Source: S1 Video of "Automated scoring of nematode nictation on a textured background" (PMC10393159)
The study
The authors build a machine-learning pipeline that tracks nematodes on a textured surface and scores nictation, a dispersal behaviour in which worms stand on their tails. They apply it to Caenorhabditis elegans dauer larvae and Steinernema carpocapsae infective juveniles. In their scoring, a worm is nictating if at least about 1/5 of its length is lifted off the substrate, and recumbent otherwise.

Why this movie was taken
It is an example of the behaviour of one freely moving dauer, cropped from the manually scored C. elegans testing video. The animal is wild type (N2), from a high-density liquid culture, 21 days after feeding of arrested L1s. Imaging is brightfield and greyscale, with no fluorescent marker, in a single panel. The regular rings are agar posts of the microdirt arena, 50 µm in diameter, 25 µm high and spaced 75 µm centre to centre, which gives the scale. Recorded at 5 frames per second (0.2 s per frame); 100 frames, about 20 s. No clock or scale bar is printed.

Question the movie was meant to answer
What postures and movements does this dauer show on the textured substrate, and how do they change over the clip?

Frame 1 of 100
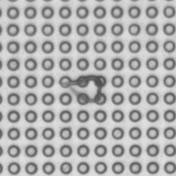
The dauer is an alternative third larval stage, non-feeding and stress-resistant, built to outlast crowding and starvation and reach new habitat. This one came from a crowded, aged liquid culture. It crawls as other C. elegans do: motor neurons alternately contract dorsal and ventral body-wall muscle against a pressurised body, while capillary force from a thin water film holds it to the agar. Nictation requires overcoming that adhesion, and posts help by giving the worm raised footholds. In other work, the cholinergic IL2 sensory neurons of the head, remodelled in dauers, are required for nictation, which promotes attachment to passing carriers. The clip asks how one animal moves among lying, lifting and waving.

At the start the dauer is bent sharply into an open hook that follows the post lattice: one stretch spans about two post intervals, then the body turns around a corner post and doubles back. Most of it is dark and sharply outlined, so it is probably lying on or between posts. The end beyond the returning arm fades into a pale, blurred streak, suggesting that it is raised out of focus. That part may be near the one-fifth scoring threshold, so nictation is possible but not certain. Head and tail cannot yet be told apart, and one frame cannot show movement.

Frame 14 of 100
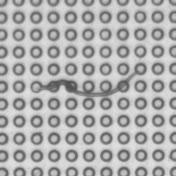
The dauer is nictating: it keeps its rear third hooked around the posts and waves the rest of its body freely. The tapered end and the bend around the corner post hold the same footholds for 2.6 s, so this is probably the tail, with the swinging end the head. The free part flips outward, curls back, then swings out again within fractions of a second, its tip often blurred above focus. By frame 10 it looks far too short for the body revealed at frame 14, so the worm was then pointing steeply upward.

It next unfurls into a long, shallow arc over about four post intervals, probably lowered close to the post tops; contact is uncertain. Body-wall muscles probably hold the rear bend steady while changing dorsal-ventral contraction swings the front, sampling space for a carrier.

The first note's near-threshold estimate was too low: about two-thirds of the body lies beyond the anchor, so nictation was likely from the start.

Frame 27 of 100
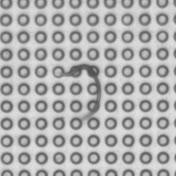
The dauer is still nictating from the same perch, and its waving has become a repeated side-to-side sweep. The rear third stays draped over the same two posts for these 2.6 s, with the tapered tip almost unmoved, so the animal gains no ground: the tail end anchors while the front searches.

From the outstretched arc, the front swings about a quarter turn to one side and curls within 0.8 s, and by frame 21 it is back outward with its curvature reversed. It swings to the same side by frame 23, is flung outward again at frame 24, its tip shifting about 0.3 mm in 0.2 s, and crosses once more to end in a deep hook. That makes three sweeps, peaking roughly 0.6–1 s apart. The reversals suggest that dorsal and ventral muscles take turns bending the free body, while the rear muscles hold their posture.

The front crosses several post rows without visibly catching, and its tip usually fades out of focus, supporting the view that it is lifted clear of the water film. Around frame 20 only about 0.3 mm of the 0.5 mm body shows, which fits an upward tilt. Such sweeps would widen the space in which the head could meet a carrier.

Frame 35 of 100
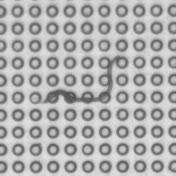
The dauer keeps its tail-end anchor and carries the sweep across to the far side of its post row, with the head leading each turn. The front tip reverses from an inward hook to point outward within 0.2 s, while the mid-body still points the old way; the mid-body then swings outward as the tip bends back again. After the tip flips once more, most of the front swings across within about 0.2 s. Bends thus seem to start near the head, with neighbouring body segments bending in opposite directions, probably by alternating dorsal and ventral contraction.

The worm now looks longer and lies mostly in focus, running along two further posts before turning sharply at one. It has probably lowered its front near the post tops, so the upright phase may be weakening, though contact is unproven. The tail tip sits slightly nearer its anchor post, perhaps a small forward slip, but the perch is not abandoned.

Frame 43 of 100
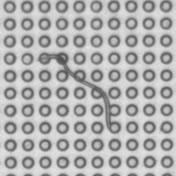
The dauer throws its front across its post row in one fast head-led sweep, then lowers it, so nictation is probably giving way to lying. The front folds over within 0.2 s and passes to the opposite side by frame 38. It unbends along its length, and by frame 40 the head is beside a post about four rows away. It stays there through frame 43 while a shallow S-bend deepens behind it. The sharp edges and near-constant focus, with roughly 0.5 mm of body visible, suggest that nearly the whole animal lies near the post tops.

The rear still uses the same two posts, but its hump flattens and its tip slides back and forth, ending perhaps 15 µm further forward. The anchor is thus looser than I described. The tail probably gives as muscle forces pass along the pressurised body, and renewed film adhesion at the front could now resist another lift. The S-bend could start forward crawling, but net travel is too small to show it.

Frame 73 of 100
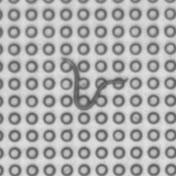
The dauer has abandoned its perch, advanced briefly, then backed away. Its head hooks around a single post and runs about 0.2 mm forward by frame 48, and its tail comes off the two anchor posts within about 0.4 s (frames 44–46), probably pulled free by the advancing front. From frame 50 the direction reverses: the head end is drawn back out of that hook along its own track while the tapered tail leads. The head end retraces about 0.5 mm by frame 72, averaging about 0.11 mm/s.

The retreat nearly stalls at frames 58–62. The head end barely moves, but the rear half sweeps across several post rows, its tip shifting 0.1–0.17 mm in 0.2 s, so it is probably free of the film, though its height is unclear. The tail then rounds another post, and the body backs into a deep U there.

In other work, A-type motor neurons drive backward bends [PMC5780044]; they probably act here. Both ends can be followed throughout: the thin, faded end is the tail and the end over two posts the head, which is just swinging off the old track. The body is mostly sharp and only about a tenth fades, so the animal is probably recumbent. What prompted the reversal is not visible.

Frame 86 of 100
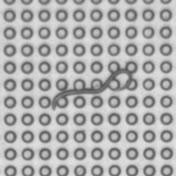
The dauer ends its reversal with a hairpin turn and crawls forward. The head, which lay across two posts, curls back over frames 74–77, passes alongside its own body, meets the departing tail near frame 81 and travels on between two post rows. The tail stays put until about frame 75, then is drawn around the old U. Each body part follows the path of the part ahead: the hairpin stays beside the same posts as the body slides through, advancing nearly 0.4 mm in the last 2 s, about 0.19 mm/s. The bends must therefore pass backward along the body about as fast as it advances, with little slip.

Reversal, deep turn and forward run, with the heading nearly reversed, match the omega-turn sequence. In other work, long reversals more often end in such turns, and RIV and SMD head motor neurons are implicated in the opening bend [PMC3614513]; whether they act here is a guess. B-type motor neurons, coupled by stretch feedback, probably drive the forward run, with posts adding sideways resistance.

The leading end is the one that waved from the perch, so it is the head and this is forward crawling. The mostly sharp body suggests it is recumbent.

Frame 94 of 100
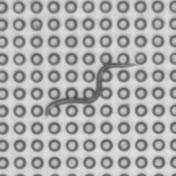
The dauer is now in sustained crawling, and its undulation has fitted itself to the lattice. The head rounds a post, runs down the gap between two columns, turns back between rows, then bends again at a further post. These alternating turns make a squared-off wave, as expected if dorsal and ventral muscles contract in turn while the posts set where each bend forms. The 25 µm gaps probably act as channels, with post flanks resisting sideways slip.

The worm advances about 0.3 mm in 1.6 s, about 0.19 mm/s, the same pace as its run out of the hairpin. The first bend stays at the same post while the body slides through it, so bends still pass backward relative to the body. The old hairpin is pulled out behind.

The trailing tail straightens into a fine point. Nearly the whole 0.5 mm body is sharp, so the worm is probably recumbent, travelling to a new place rather than searching from a perch.

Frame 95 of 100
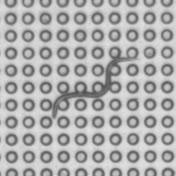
The dauer keeps crawling along the same track, threading its body through a path the head has already laid out. The head moves nearly 40 µm further down the gap between two columns in 0.2 s, and the trailing tip is drawn in by about 35 µm, though its fading makes its exact position uncertain. That is about a thirteenth of a body length, unchanged from the recent pace.

All three bends stay at the same posts as the body slides past them, so little of the muscle effort is lost to sideways slip. The newest bend, by the head, is now more complete, turning the front down the gap. Dorsal and ventral muscle contractions probably keep passing tailward at a speed matching the advance.

The blunt front is sharply focused and only the thin tail looks pale, so the worm is probably still recumbent, with no sign of renewed lifting.

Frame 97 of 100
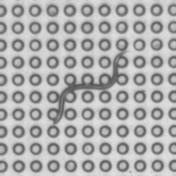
The dauer starts the next half-wave of its crawl: the head comes out of the gap between two columns and hooks around the far side of a post, turning opposite to the bend just behind it. The tip first leans toward that post, then curls under it, while the older bends stay beside the same posts. The new curve therefore begins at the head, and the body behind slides through the existing track.

In other work, head motor neurons such as SMD and RMD steer neck muscles, and following segments copy that bend. Here the neck muscles on the side facing the post are probably contracting, perhaps with the post's flank setting where the turn forms.

Relative to the posts, the head advances about 65 µm and the tail tip is drawn in by about 75 µm in 0.4 s. That is close to the earlier crawling pace, with little slip. The front stays sharp, so the worm is probably still recumbent.

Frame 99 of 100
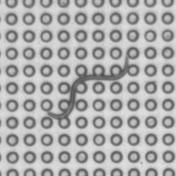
The dauer completes the bend it had just begun at the head, with no sign of returning to nictation. In 0.4 s the head swings under the post and runs about one post interval (75 µm) along the gap between two rows. Its tip then tilts slightly back toward the upper row, so the bend now exceeds a right angle. Neck and anterior muscles on the inner side are therefore probably still shortening. The outer flank also overlaps the rim of the post below, which may limit how far the front skids outward.

Behind it, the two older bends stay beside the same posts while the tail is drawn in by roughly 80 µm and its terminal curve disappears as it enters the column gap. Matching advance at both ends, near 0.19 mm/s, again indicates little slip. The body stays mostly in focus, so the worm is probably recumbent and travelling forward.

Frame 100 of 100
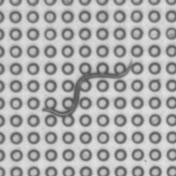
The dauer ends the clip still crawling, and its head seems to be starting the next opposite bend. In 0.2 s the front slides about 40–50 µm past the post it was skirting and reaches the opening between the next two columns. There its tip levels off instead of continuing to curl toward the upper row. The neck muscles on the inner side of the last bend are probably relaxing as the opposite side begins to shorten, but the change is slight and one frame cannot confirm a new half-wave.

The two main bends behind stay beside the same posts. The tail is drawn in by roughly 40–45 µm and its bend opens, so advance at both ends still roughly matches, at about 0.2 mm/s with little slip. Only the thin tail fades, so the worm is probably recumbent. Across 20 s, this animal goes from anchored waving, through a short advance and a reversal ending in a hairpin turn, to forward travel, with no clear return to head-up waving once it left the perch; what triggered each switch is not visible.

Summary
The dauer, a non-feeding dispersal larva, uses one set of body-wall muscles for two behaviours: waving from an anchor to meet carriers, and crawling to new ground. From 0 to about 7 s (frames 1–35) its rear third stays hooked over two posts while the front two-thirds sweeps side to side, often out of focus and foreshortened, so probably lifted clear of the water film. Bends seem to start near the head and alternate, probably as dorsal and ventral muscles contract in turn. By 8.4 s (frame 43) the body is long and sharp, probably lowered, and the anchor is slipping. The tail then leaves the perch (frames 44–46) as the head hooks around a post and crawls about 0.2 mm forward. From 9.8 s (frame 50) the worm backs up about 0.5 mm, tail leading, with a near-stall at frames 58–62 while its rear half swings across the posts. At about 14.5–16 s the head curls back in a hairpin, and from 15 to 19.8 s (frames 76–100) the body slides forward along the track the head lays out between posts, at a steady 0.19 mm/s or so with little slip.

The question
The movie answers this well in plan view. The order is anchored waving (frames 1–35), probable lowering (35–43), release and a short advance (44–49), reversal (50–73), a hairpin turn into forward crawling (74–86), then a squared-off wave through the lattice (86–100). Frames 14–27 best show waving; frames 50–57 and 63–72 the reversal; frames 86, 95 and 100 travel. The ends can be followed throughout: the end that waved leads the final crawl, which supports its being the head. Height is only inferred from blur and apparent length, so the exact moment nictation ended is uncertain, as is whether the swinging rear at frames 58–62 was lifted. Still, about two-thirds of the body beyond the anchor is well above the one-fifth threshold. One animal cannot show what triggers each switch.

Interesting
1. The crawling bends stay beside particular posts, and straight stretches run along the gaps. The lattice may set the wavelength and reduce slip, perhaps through touch or stretch feedback. I am fairly confident of the alignment, but not of its cause. In larger, liquid-filled post arrays, worms moved fastest when post spacing matched their wave, and *mec-4* and *mec-10* mutants were slower [PMC2430527]. Test by varying post spacing for dauers on a thin film, and by comparing these touch mutants with wild type.

2. The tail anchor slides as the front is lowered (frames 36–43) and comes free as the head hooks a post and pulls forward (44–46). The pull might dislodge the tail, or the animal might release it actively. Confidence in the order is good, but in the cause low, given one event. Test by recording many bouts from the side, with muscle calcium imaging, and asking whether the tail muscles relax before it slips.

3. Leaving the perch is followed by a reversal and a hairpin that nearly reverses the head's direction. Dauers may use this reorienting sequence when they give up a perch. Confidence in the sequence is high, but its link to leaving is a guess. Test by comparing reversal and turn rates after nictation with those during ordinary crawling, then silencing RIV or SMD neurons.

